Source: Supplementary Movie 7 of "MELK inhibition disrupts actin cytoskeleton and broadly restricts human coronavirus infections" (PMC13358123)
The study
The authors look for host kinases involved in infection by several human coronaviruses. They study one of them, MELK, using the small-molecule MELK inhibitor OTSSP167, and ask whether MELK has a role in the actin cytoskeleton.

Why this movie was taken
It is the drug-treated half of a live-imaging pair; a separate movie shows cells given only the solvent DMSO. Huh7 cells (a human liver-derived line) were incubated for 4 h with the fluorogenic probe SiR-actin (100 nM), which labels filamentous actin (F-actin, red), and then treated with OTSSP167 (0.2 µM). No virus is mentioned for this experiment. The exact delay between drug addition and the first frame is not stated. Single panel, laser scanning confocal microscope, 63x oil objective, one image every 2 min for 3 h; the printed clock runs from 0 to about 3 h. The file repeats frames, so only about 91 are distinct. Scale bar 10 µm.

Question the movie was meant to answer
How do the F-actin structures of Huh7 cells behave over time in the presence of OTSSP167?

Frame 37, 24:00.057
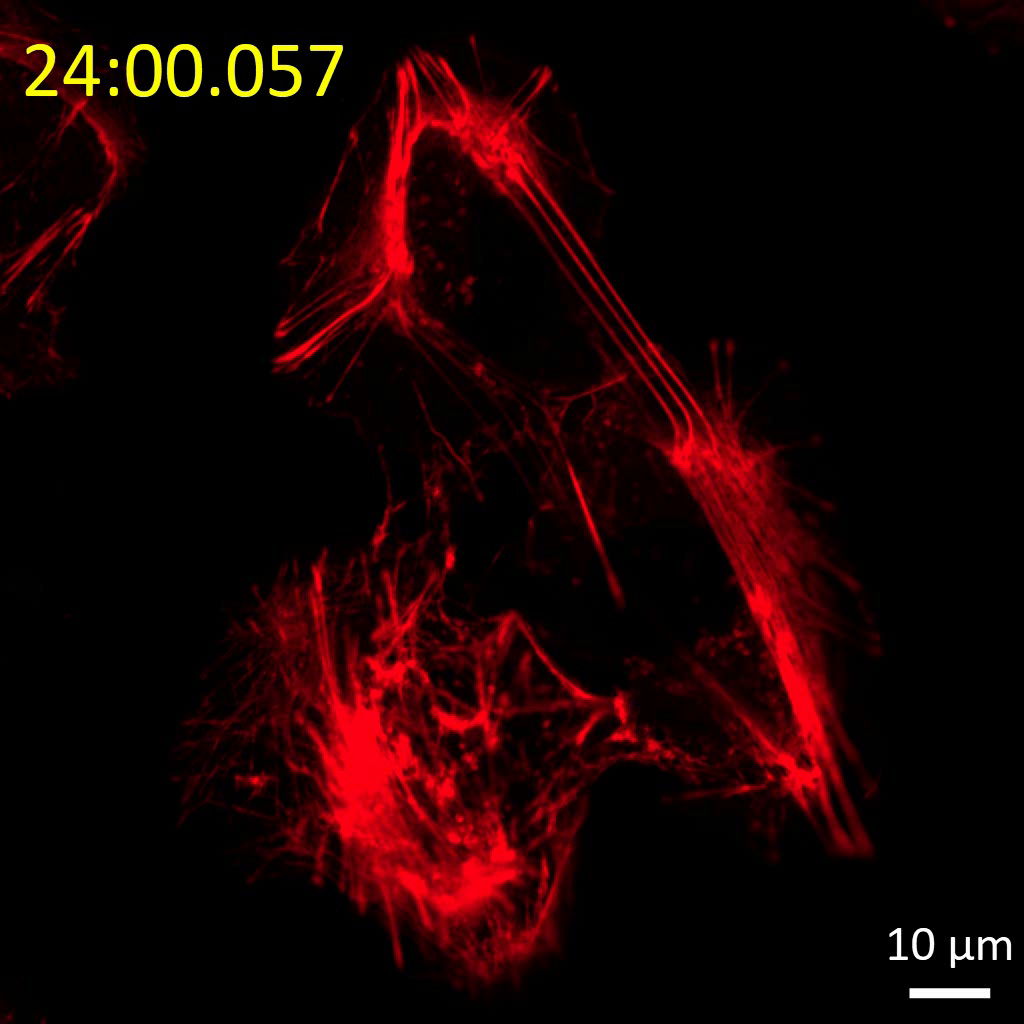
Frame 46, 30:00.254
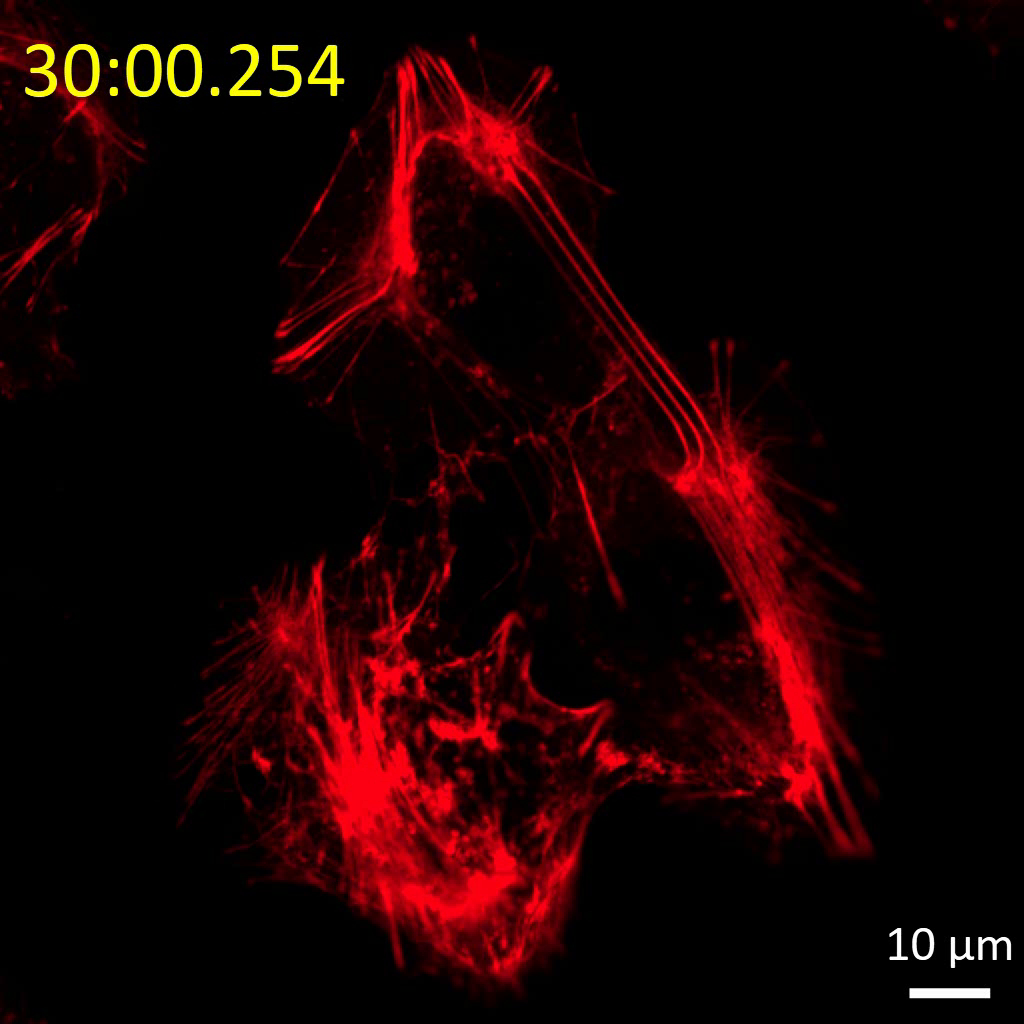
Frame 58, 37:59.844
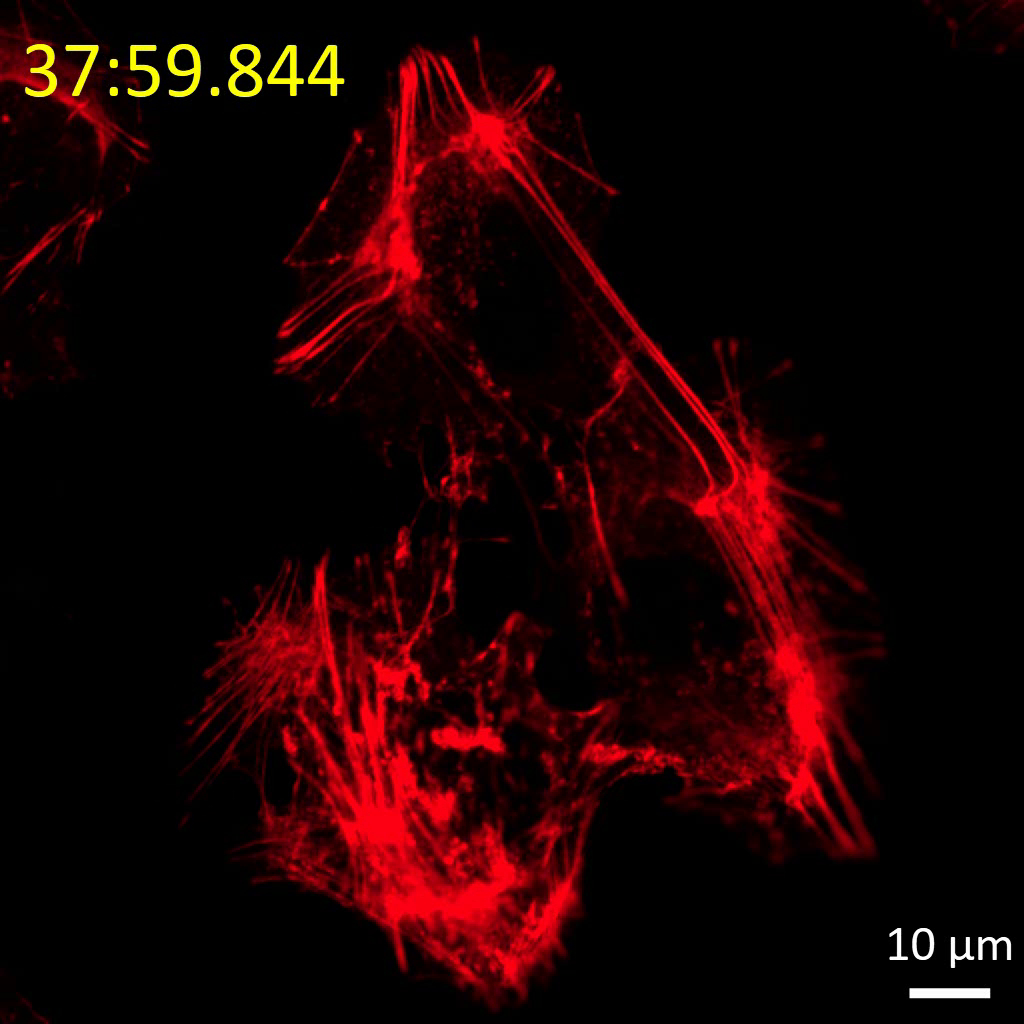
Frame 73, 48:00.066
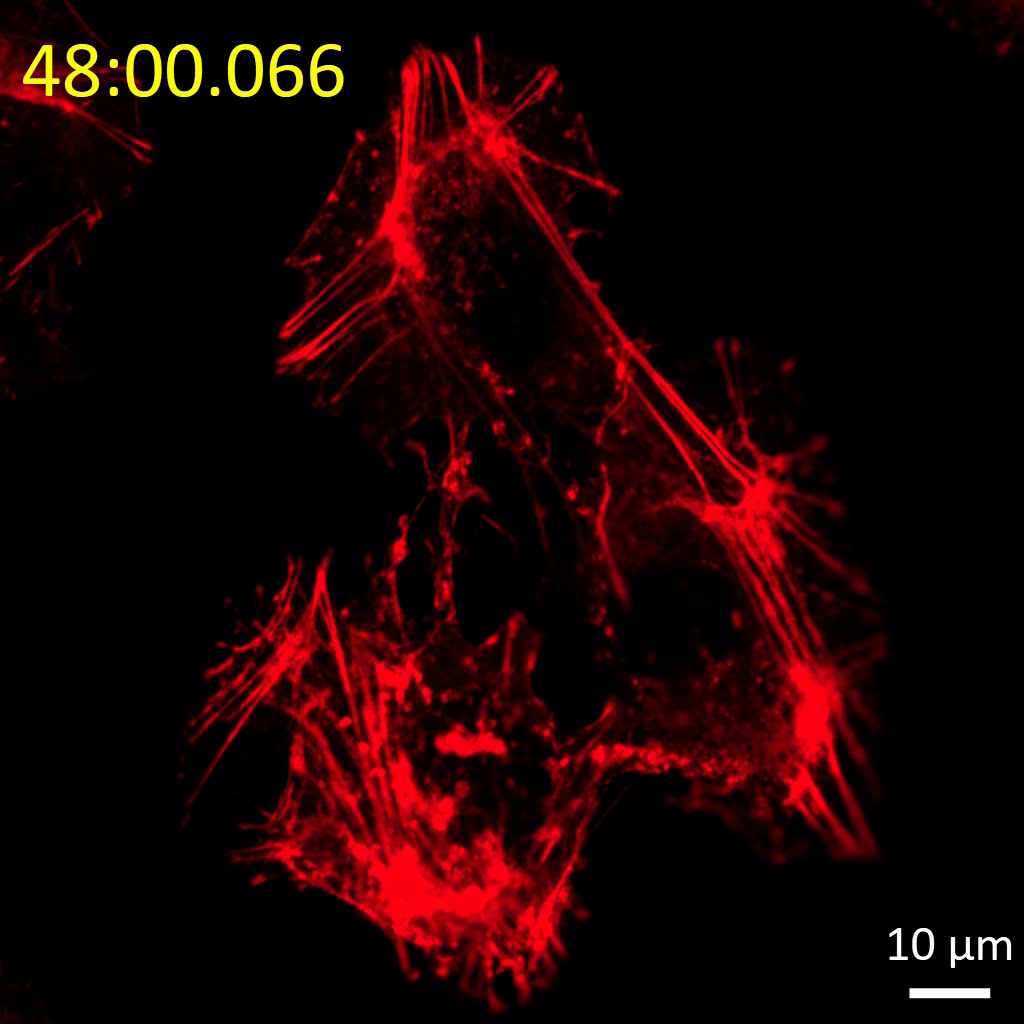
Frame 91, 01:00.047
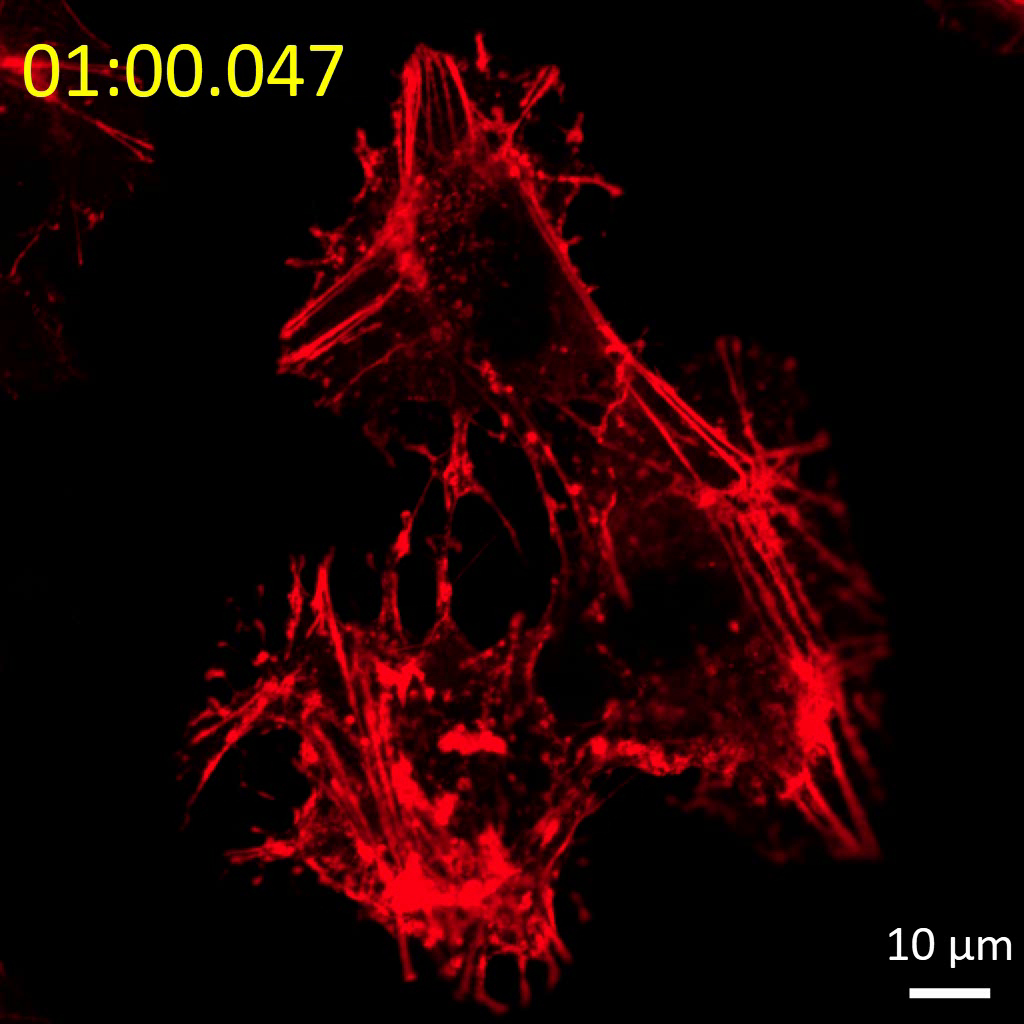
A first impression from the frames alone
Towing stalls in two cells at about 50 min, just as margins begin to hollow: a shared switch from contraction to relaxation. Seen: the cable insertion and the third cell's bundle focus both advance until about 48-50 min, then stop. Between 50 and 60 min smooth edges become scalloped, with beaded branched spikes. These cells have very different architectures, so a shared stop suggests a common cause rather than each bundle reaching its own mechanical limit. Inference: inhibitor action crossing a threshold, cumulative light or probe load, or force transmission through the contacts could each do this. The two-phase course (tightening, then loss of tension) is more informative than a simple F-actin loss.

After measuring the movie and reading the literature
Drug-treated actin bundles turn back at similar times
In one field of cells given a kinase inhibitor, actin bundles in two of three main cells were pulled one way for about 45 minutes and then stopped or slid partly back within minutes of each other; the third cell was unclear, and solvent-treated cells also show scattered, less frequent turning back.

What could not be tested comes first: one OTSSP167 field exists, with no replicate, dose, washout, light-dose, myosin or force measurement. Nothing here assigns a cause.

The reader said towing stalls in two cells at about 50 min as margins begin to hollow. In cell C (right) it does more than stall. Three features of one connected bundle advance about 9 um between 24 and 44 min, peak at 48 min and retreat; 12 of 18 automatic tracks there turn back by more than 6 px. In cell B (lower left) named bundles stop or creep back, and 9 of 26 tracks turn back by more than 6 px, median 52 min. In cell A (top) only 3 of 16 do. So the shared timing covers 2 of 3 main cells. Anchored tips move 1-3 px, so drift is not the cause; a gradual focus change is not fully excluded.

The control is less clean than it first looked. A strict direction test gave 18 of 37 reversing tracks against at most 5 at any time in DMSO. A turn-back test with one pipeline gave 20-28 of 44-51 treated tracks against 1/21 to 5/13 in DMSO windows, overlapping at larger thresholds. Turning back happens without drug; what stands out in the treated field is its frequency and clustering near 44-54 min. The DMSO file also has 4-min spacing where Methods say 2 min.

"Contraction to relaxation" is half right. In the one A-C pair, the cable stretches from 353 to about 442 px while C's lower segment shortens, then shortens to about 386 while that segment lengthens. One bundle yields and the stretched cable pulls or springs back. Yielding is my inference.

A single shared switch is poorly supported. Margins open from 30 min in B and from about 46-48 on A's left. At the lower-left edge, bundles brighten near 100-110 min and clump by 130, though tracking gave no turn time there. Mechanical coupling and chance timing remain open.

The paper reports "rapid aggregation followed by quick depolymerization" and plots both phases. Its Supplementary Fig. 7 shows pellet F-actin unchanged at 1 h and lowest at 4 h. Brightness in this movie is also still near maximum at 48 min. This fits mechanical yielding before bulk filament loss, but the delay between drug and first frame is unknown. ROCK inhibitor imaging gives a similar spiky end state. What is left as new is the reversal and its length changes in one field: a modest refinement of a published course.

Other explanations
(1) Mechanical coupling, one bundle's yielding resets neighbours (~0.25): A and C share the cable; B is joined to them only by thin strands, yet turns within ~4 min; not excluded. (2) Ordinary bundle dynamics plus chance timing in one field (~0.15): DMSO tracks also turn back, with overlapping proportions at larger thresholds; against, the concentration in 44-54 min is higher than in DMSO. (3) Cumulative light or SiR-actin load (~0.1): no comparable DMSO peak over 3 h, but the DMSO file has 46 distinct frames at ~4 min although Methods say every 2 min, so equal exposure is unproven. (4) Drift, gradual focus change or frame repeats (~0.05): anchored tips stay. The source of a drug effect, MELK or off-target, is untestable here: OTSSP167 inhibits Aurora B (~25 nM), BUB1 and Haspin.

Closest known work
Nearest: PMC13358123 (opened, passages and figures), same recording: reports the two-phase aggregation then loss; left as new only the direction reversal, its timing and the segment length changes. PMC7693753 (opened, passages): SiR-actin imaging every 2 min with ROCK inhibitor netarsudil; fibres disassemble over minutes to 2 h with long thin processes; no pull-then-reverse in the passages read. PMC5584170 (opened, passages): in yeast rings, blocking actin polymerization gives clustering rather than contraction; different system. PMC4833387 (opened, passages): OTSSP167 off-targets. PMC4678118 and PMC4812326: search openings only, not opened; cofilin/ADF loss raises contractile fibres and tension; stress fibres bear tension and are viscoelastic.

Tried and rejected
Plain stall (C reverses). Global loss of tension (A-C cable shortens). Stage jump or repeated frames. My earlier claim that DMSO lacks the event: rejected by checks, it has scattered turn-backs. The a check contrast (18/37 versus at most 5) used a stricter direction test and remains, but overstates the difference. A check used uneven repeated DMSO frames; replaced. Optical flow unused. Edge-cell tracking failed: upper-left tracks sat mostly on the text mask or were lost; lower-left features barely moved, so those cells give no turn time. A check drift points partly lay on the text mask; drift redone with anchored tips.

